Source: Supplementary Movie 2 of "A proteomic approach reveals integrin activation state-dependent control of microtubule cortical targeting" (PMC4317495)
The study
The authors use antibodies that hold β1 integrin, a cell-surface adhesion receptor, in either an active or an inactive conformation. They identify the proteins associated with each state and examine the microtubules of cells spread on each antibody.

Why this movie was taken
Fixed images give only a snapshot, so live cells were filmed to follow microtubule dynamics. This is a human U2OS cell plated on glass coated with the inhibitory anti-β1 integrin antibody (4B4, stabilises the inactive state); a companion movie shows a cell on the stimulatory antibody. The cell was transfected with the GFP-tagged microtubule-binding domain of ensconsin (labels microtubules) and Lifeact–RFP (labels actin). Only the GFP channel is shown, with inverted contrast, so stronger signal is darker. Single panel; spinning disk confocal, 100× objective, serum-free medium, 37 °C, imaged after about 30 min of plating. One frame every 10 s; no clock or scale bar is visible in the frames supplied.

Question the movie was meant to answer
How do microtubules in a cell on this antibody behave over time, particularly in relation to the cell edge?

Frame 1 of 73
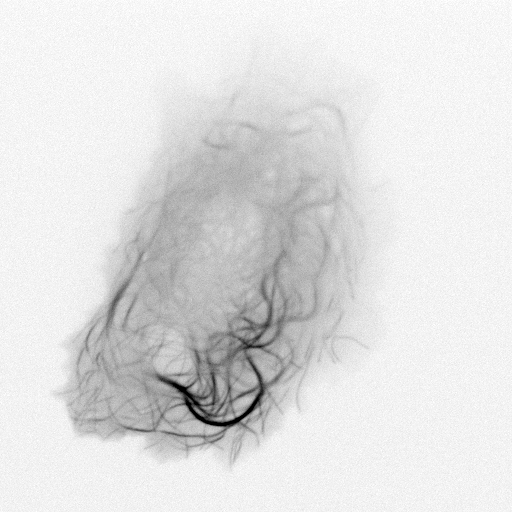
This U2OS cell is held to the glass by an antibody that keeps β1 integrin inactive, so it has a grip on the surface but probably little of the normal adhesion signalling. Microtubules are tubulin polymers whose plus ends typically grow outward, pause, shrink and regrow. In other spreading cells, complexes beside mature adhesions can capture and stabilise those ends near the edge. The experiment asks what microtubules do at the margin when β1 integrin is held inactive. Ensconsin's microtubule-binding domain decorates the polymer along its length, so single microtubules appear as faint threads and bundles as darker ones; diffuse haze is probably unbound probe plus out-of-focus polymer.

About 30 minutes after plating, the cell is elongated and its array is uneven. At one end, a very strong signal marks a thick bundle bent into a U, with other microtubules curving inside it. Beyond it, long microtubules sweep roughly parallel to the margin, while thinner ones reach close to the ragged edge, some pointing outward. The array is therefore not a simple radial one, though microtubules do enter the periphery. The pale central region is probably the nucleus, and a smaller round clearing near the bundle may be a vacuole. The opposite end is blurred, perhaps lying above the focal plane. Whether the peripheral ends persist, shrink or buckle needs later frames.

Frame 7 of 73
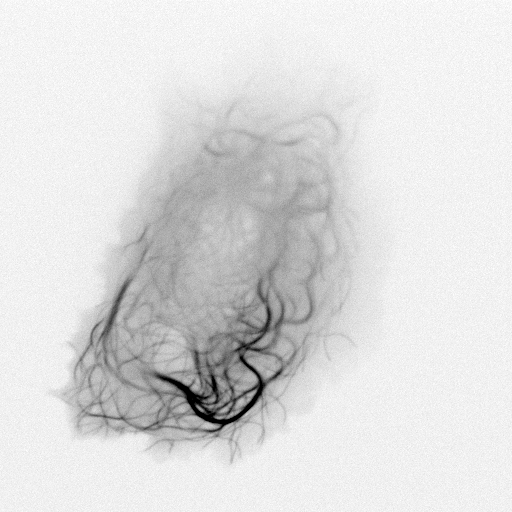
Over this minute, microtubules on the flank and at the far end of the cell are pushed inward and bend, while the outline of the cell changes little. The polymers beside the nucleus go from gently curved to clearly wavy, the loop at the far end sinks toward the cell body and kinks, and a hooked microtubule near the side margin shifts inward with its shape largely kept. Keeping that shape points mainly to transport of existing polymer. Waviness is what compressed microtubules show, so actin retrograde flow or actomyosin contraction is probably carrying them, with motors on the polymer as an alternative; actin is not shown here.

At the margin, some ends are switching between growth and shrinkage. A long microtubule near the lower flank shortens from its tip within 20 s, extends again almost to the edge over the next 20 s, then shrinks back to a stub, along much the same path and beside threads that stay sharp. That sequence is dynamic instability at an end that is not held. The thick U-shaped bundle stays put and the microtubules inside it crowd closer, so bundled polymer is more persistent than the peripheral threads.

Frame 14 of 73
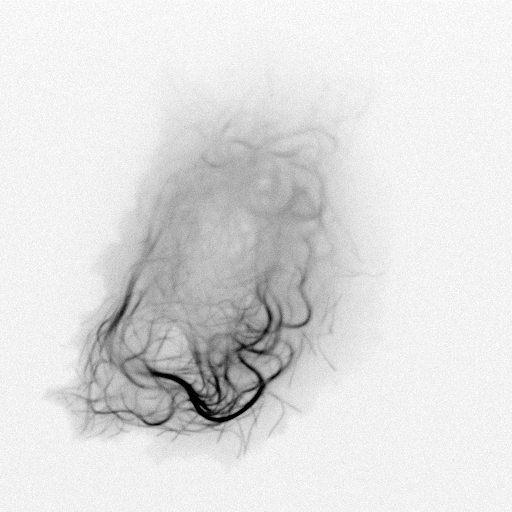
Microtubules keep growing back into the margin while older ones behind them continue to buckle and move inward. Along the flank beside the U-shaped bundle, one arm of the hooked microtubule shortens step by step to a stub, while its other arm still reaches toward the edge. Next to the U a thin microtubule emerges and lengthens over successive frames until it nearly touches the margin, and another near mid-cell appears partway through the interval and is still there at the end. The stepwise advance, with a nearly straight shaft, fits plus-end growth not yet bent by compression, though outward sliding could contribute. The earlier loss of peripheral polymer was therefore no lasting retreat: microtubules can reach the edge with β1 integrin held inactive, but whether they stay is unsettled.

At the corner near the bundle, a long microtubule or thin bundle that ran along the margin folds step by step into a deep loop, with its contour still traceable. Folding without obvious shortening supports compression, probably by actomyosin or motors. The loop at the far end also sinks further inward, while the thick bundle persists with only modest bending.

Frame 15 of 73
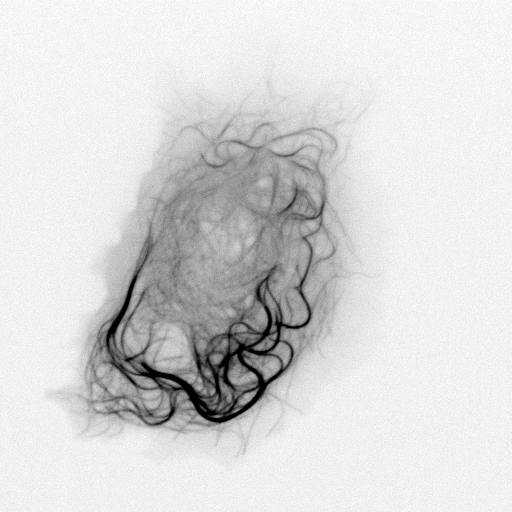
The thick part of the microtubule array has probably not reorganised in these 10 s. The bends and crossings match those of the previous frame, but polymer sharpens across the whole cell body at once, which means the focal plane shifted, probably away from the glass. The thin, outward-pointing microtubules beyond the U become paler together but keep their full length, so they most likely lie lower, near the substrate, and their dimming should not be read as depolymerisation. One on the adjacent flank, the surviving arm of the hook, instead loses most of its outer part while its neighbours can still be followed to their tips; it has probably begun to shrink.

The new plane shows how the cell arranges its polymer in depth. The U-shaped bundle is no isolated structure but joins thick bundles that run up one flank and fold repeatedly along the other, partly enclosing the cell body, while fine microtubules cross the centre. The far end has its own wavy, looped microtubules and thin ones reaching outward, which supports the earlier guess that it sat above focus. Buckled polymer is therefore widespread around the cell body, consistent with compression of long microtubules, though a single step cannot show the force. Some earlier appearances and losses at the margin may also reflect depth.

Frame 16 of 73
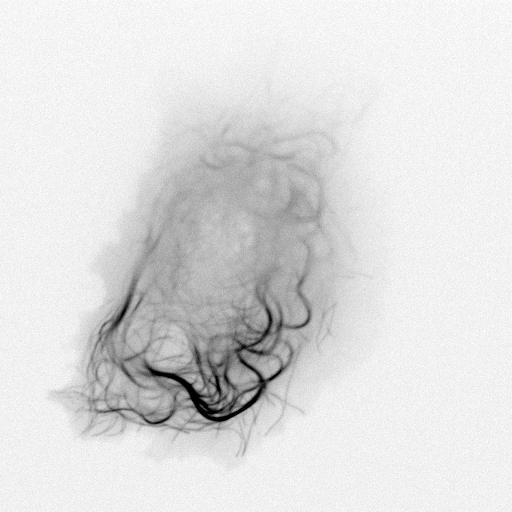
The thick bundles have probably not rearranged in these 10 s; focus has moved again, apparently back toward the glass. They keep their bends, while polymer around the nucleus and at the far end blurs together, which simultaneous depolymerisation would not explain since the blurred contours remain in place.

Thin microtubules pointing outward near the U-shaped bundle are crisp again at full length, supporting the view that they lie low in the cell and that their fading was not loss. The flank microtubule that had shortened does not come back with them: only a stub remains although the margin around it is in focus, so that one did shrink. Some microtubules therefore reach the thin margin beneath the level of the coiled bundles and turn over there within tens of seconds. The long flank bundle is sharp near the U but blurs toward the nucleus, so it probably climbs over the thicker cell body, and fine curved microtubules now resolve beside the folded bundles. The cell thus seems to hold two layers, buckled thick bundles higher up and slender microtubules near the antibody-coated surface. Whether any of those lower ends are captured remains open.

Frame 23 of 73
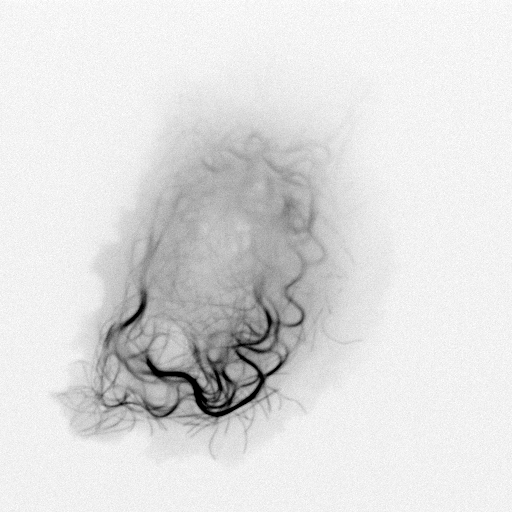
The thick bundle along one flank buckles over these 70 s, the clearest sign yet that the cell compresses its long microtubules lengthwise. It starts nearly straight, bows inward and then folds into an S step by step, staying dark and continuous, so the polymer is being bent rather than lost. The opposite flank's bundle becomes more zigzag, and one arm of the U-shaped bundle kinks more sharply, while the outer outline barely moves. Inward actomyosin flow probably supplies the load; motors sliding microtubules could add to it.

Outside the bundles, ends at the margin behave in two ways. Of the pair pointing outward from the U, one shrinks back early and the other stays, becoming curved; a new microtubule grows out beside it. A third, on the flank side of the U, keeps its outer end almost at the edge for the whole interval while its shaft bends into a wave, as expected if the end is held or blocked while the rest is pushed. Beyond the opposite flank a long curved thread grows out and another shortens, though focus may contribute. The corner lobe holds a denser fan of fine microtubules reaching close to its edge. Plus ends therefore still explore the margin and several hold their position there for about a minute, so turnover is mixed with lingering; what holds those ends is not shown.

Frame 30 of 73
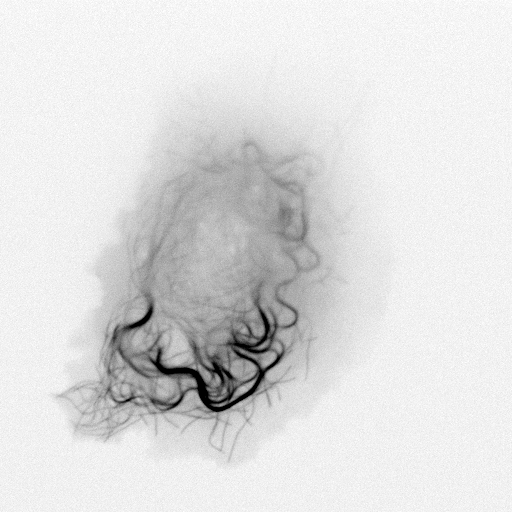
The cell keeps drawing its thick microtubule bundles inward while thin microtubules beyond them turn over faster. Over these 70 s the flank bundle's S-bend tightens into a hook, the opposite zigzag shifts toward the nucleus, and the U-shaped bundle moves slightly inward, largely keeping its shape. The far-end loops also sink inward. The gradual, shared direction fits continuing actomyosin flow or contraction, though motors remain possible. One arm of the U now ends in a small fork, perhaps because its microtubules are splaying apart or their ends are coming into focus.

Outside the U, one of the two curved threads stays traceable: its end slides along the margin as the thread lengthens, and its shaft bows until it folds into a sharp hook. It is thus the same microtubule bending against the edge, not a replacement. The microtubule whose end had sat at the edge on the flank side now shortens away, another grows nearly to the margin and shrinks back within the interval, and a long, nearly straight one reaches close to the edge by the end. The long thread beyond the opposite flank retreats from its tip in about 20 s, and short, straight ones appear nearby later. Ends therefore approach the margin repeatedly; some glide or stay there for a while and then let go, which fits short-lived rather than absent holding.

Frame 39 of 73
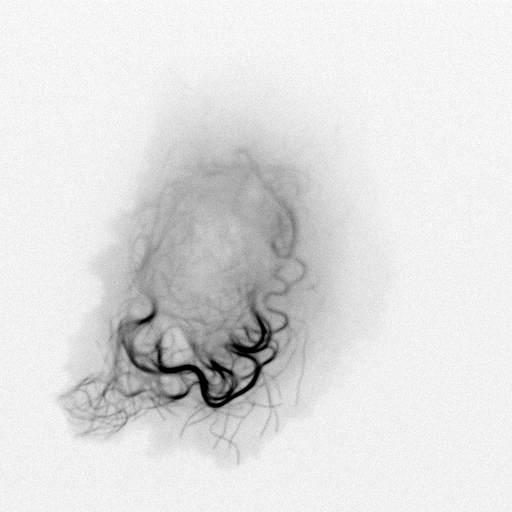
The cell continues to draw its thick bundles inward over these 90 s, while thin microtubules outside them grow, bend and in part linger near the edge. The folded flank bundle shifts toward the nucleus with its loops intact, and the loops beside the nucleus and at the far end follow gradually. The U-shaped bundle moves less, so the load or resistance probably differs along the array. The fork on its arm closes to a single stem, so it was probably a transient splay or a focus effect.

Beyond the U, the hooked microtubule keeps its bend but extends again at its outer end, becoming a wavy thread that reaches the margin. The long straight one beside it retreats from the edge midway, and neighbouring threads lengthen and curve toward the margin. Along the flank, a short thread lengthens step by step, running roughly parallel to the edge, as continued plus-end growth would produce. In the corner lobe, the outward-pointing fan becomes a curled mesh although the lobe's outline barely changes. Polymer therefore reaches the periphery and often buckles or is deflected there. Ends that stay while the shaft bends, next to ends that shrink away, suggest uneven rather than uniformly missing hold at the margin, though resistance from peripheral actin could also stop them.

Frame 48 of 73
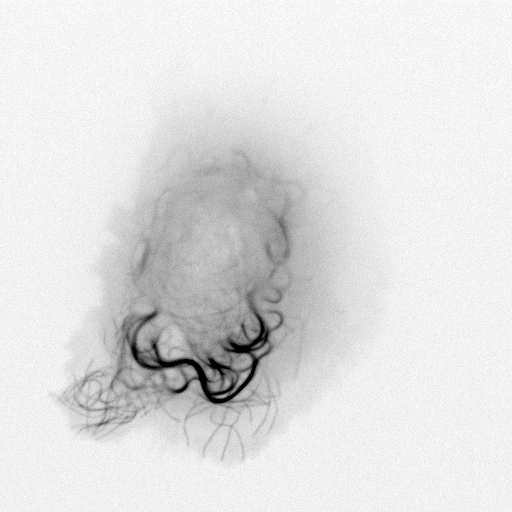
The cell is packing its older microtubules closer to the nucleus while young ones keep probing the margin. On the side nearest the corner lobe, strands that lay apart in the arm of the U-shaped bundle draw together over these 90 s into a darker, smoother arc. Existing polymer is therefore probably being gathered by inward compression, perhaps with crosslinking, rather than new polymer being added. The loops along the opposite flank also move inward and tighten, although some blur, so part of their fading may be focus.

Beyond the U, two microtubules beside the wavy thread lengthen to the margin early in the interval, and the wavy thread itself drops back and regrows, so the three form a fan of gently curved threads. Two of the ends stay close to the edge for about a minute while their inner parts shift inward, which again shows ends that linger under load. The long thread beyond the opposite flank behaves differently, shortening steadily from its outer end while its neighbours stay sharp, so it is shrinking. In the corner lobe, the mesh curls further into rings within a nearly unchanged outline, as expected if polymer grows or is pushed into a confined edge. Arrival at the margin is thus common, and a stay of a minute is not rare.

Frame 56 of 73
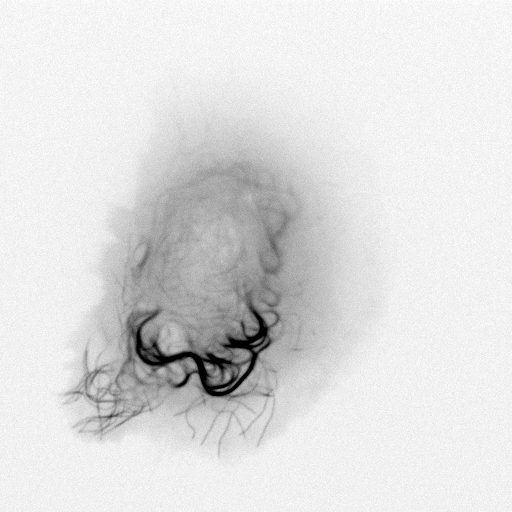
The cell keeps carrying its thick bundles slowly inward while the ends of several marginal microtubules stay behind near the edge. Over these 80 s the U-shaped bundle shifts slightly toward the nucleus with its bends intact, and the far-end and opposite-flank loops sink further. With their shapes so well kept, the bundles are mostly being transported, with little new buckling; actin flow or contraction remains the likeliest driver.

Beyond the U, the fan of curved microtubules persists rather than being replaced: its inner crossing is drawn inward and its threads straighten and slant, while the middle end finishes close to the margin, the left one is drawn back a little, and the right one shortens only at the end. Two smooth threads beside the fan lengthen, one of them almost to the edge. These ends therefore stay or advance while the array behind them moves away, which a complete lack of hold would not readily give, although continued growth could make up for inward transport. In the corner lobe, the rings partly open into separate curved threads, and straighter ones line the lower edge, so the curling was not a one-way collapse. Beyond the opposite flank, the faint long thread shortens and bends into a short hook, and tiny isolated segments appear nearby. Stays of a minute or more at the periphery now seem common beyond the U.

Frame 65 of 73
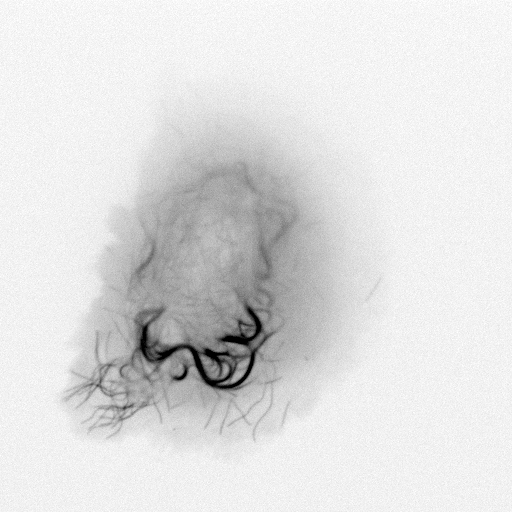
The margin's microtubules are still being renewed, and they now approach the edge with fewer curls, while the thick bundles keep creeping inward. In the corner lobe, the remaining rings open into straighter threads spreading toward the edge, and short straight microtubules appear along the flank above it and between the lobe and the U. This fits fresh plus-end growth and perhaps some release of compression, so bending there is reversible.

Beyond the U, one long thread bends into an S while its outer end stays near the margin throughout. Followed back, this end has been near the edge since about frame 36, close to five minutes, the longest stay so far, though nothing here identifies an anchor. The fan beside it loses its hold in turn: its ends shrink back from the margin one after another. The hooked thread beyond the opposite flank is lost midway. Two short microtubules with no visible link to the array appear near the margin, one on the flank side of the U and one farther out on the opposite flank, and both lengthen severalfold within the minute. They may be free, growing microtubules or the in-focus parts of longer ones. The two arms of the U draw slightly closer, as expected if contraction continues.

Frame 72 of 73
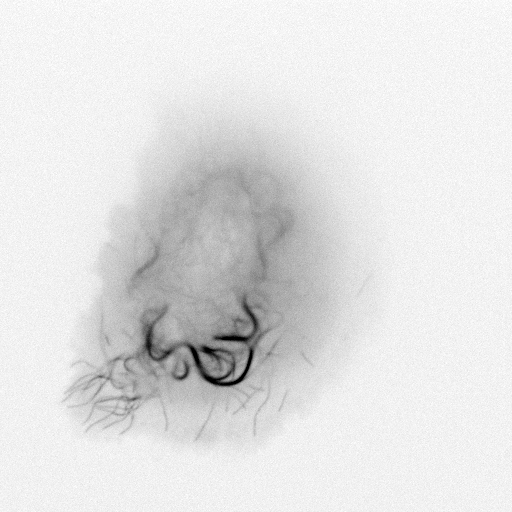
The margin still combines renewal with a few lingering ends, while the thick bundles remain long-lived. The S-shaped microtubule beyond the U keeps its outer end near the edge through these 70 s, drawing back only slightly toward the end. Its whole stay is about six minutes, so an end can persist with β1 integrin held inactive, though nothing here shows a molecular anchor. Its neighbours turn over: one short thread lengthens steadily until it reaches almost to the margin, and others become a crossed cluster nearer the U.

In the corner lobe, the straighter threads curve again as their ends stay close to the edge, fitting renewed compression or growth against resistance. The isolated segment on the opposite flank slides inward with its orientation kept, which suggests transport, and it loses about half its length in one step and then regrows, so it has a dynamic end of its own. The U creeps inward too; its dimming in the last frame is mostly focus. Overall, microtubules reach the edge with β1 integrin held inactive and some stay for minutes, but most bend, move or shrink back while the bundled array retreats, consistent with hold that is limited rather than absent.

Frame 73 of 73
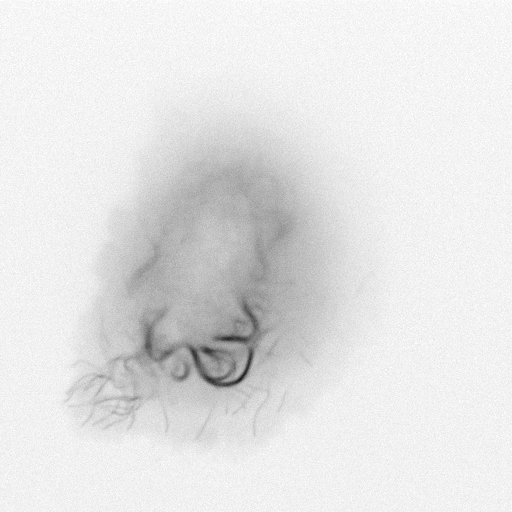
The microtubule array has probably not reorganised in these 10 s. The U-shaped bundle, the folded flank bundle and the small loop between them keep their bends and positions, yet all fade and soften further together with the thin microtubules at the margin. Depolymerisation would be expected to shorten ends or break contours, so the focal plane has most likely shifted again, perhaps below both layers, since neither sharpens.

At the margin, the S-shaped microtubule and the long thread beside it still end near the edge, extending their stay slightly, while the fan in the corner lobe shifts only a little. The movie therefore closes on the same picture: plus ends probably reach the periphery without β1 integrin activation, a few linger for minutes, and most are bent, moved or replaced over longer intervals. Weak capture remains an inference, because neither adhesions nor actin are shown.

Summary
This U2OS cell is held to the glass by an antibody that keeps β1 integrin inactive, and its microtubules behave as two populations. Long, thick bundles persist for the whole 12 min, buckling and moving inward. Thin microtubules in the periphery grow to the margin and shrink back, some within 20 s, while a minority keep an end there for minutes. At 0 min, a U-shaped bundle and curved flank microtubules surround the cell body. By 2 min 20 s, a focus change reveals that thick folded bundles partly enclose the nucleus. Between about 2 min 30 s and 5 min, one flank bundle folds into an S and then a hook without breaking, which shows bending under load, probably from actomyosin or motors. From 5 to 12 min, bundles on both flanks compact toward the nucleus and the U follows slowly, while the outline moves little except at the far end. The distance from the U to the margin it faces grows nearly threefold over the movie, leaving a widening strip with few microtubules. In the corner lobe, curls open and re-form. Focus shifts limit what can be said about the far end.

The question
Partly answered. Microtubules reach close to the edge with β1 integrin held inactive, but the array as a whole withdraws from it. Many ends grow out and shrink back (frames 1–7, 14–16, 23–30, 40–48), while older bundles are carried inward (frames 16–72). Others linger. One beside the U sits at the edge for about two minutes while its shaft buckles (frames 12–24), a fan beyond the U holds near it for two to three minutes (frames 42–57), and the S-shaped microtubule can be followed near it for about six (frames 36–73). Holding at the margin is thus limited rather than absent; continued growth against a barrier could look similar. In the companion movie, a cell on the stimulatory antibody keeps a much denser array whose outer threads stay close to most of its edge, although its probe signal is stronger. That fits better capture when β1 integrin is active, as focal adhesions are known to recruit microtubule-stabilising complexes (PMC4995097). These are single cells, and adhesions and actin are not shown, so the cause is not established.

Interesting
The thick bundles fold repeatedly yet remain continuous. They may be crosslinked, long-lived microtubules compressed by actomyosin or motors. The companion cell also has thick, curved bundles, so these are not peculiar to inactive β1 integrin. The probe may contribute: the ensconsin domain stabilises microtubules and can bundle them in vitro (PMC10908866). I am confident of the folding but not of its cause. Blebbistatin, dynein inhibition, low probe expression and acetylated-tubulin staining would test this.

The flank opposite the corner lobe becomes a broad, microtubule-poor margin as its bundles retreat and its outline hardly moves (frames 1–72). Late on, short microtubules with no visible link to the array appear there and beside the U, lengthen, and one shrinks and regrows (frames 59–72). They could be severed, newly nucleated, or parts of longer ones out of focus. Z-stacks with EB3 and the recorded Lifeact channel would distinguish these.

Microtubules in the corner lobe curl into rings, straighten and curve again while the outline changes little (frames 39–72). Compression may rise and fall locally, or new polymer may replace the curled polymer. The shape change is clear, its origin uncertain. Photoactivated tubulin with actin imaging would tell bending from replacement.

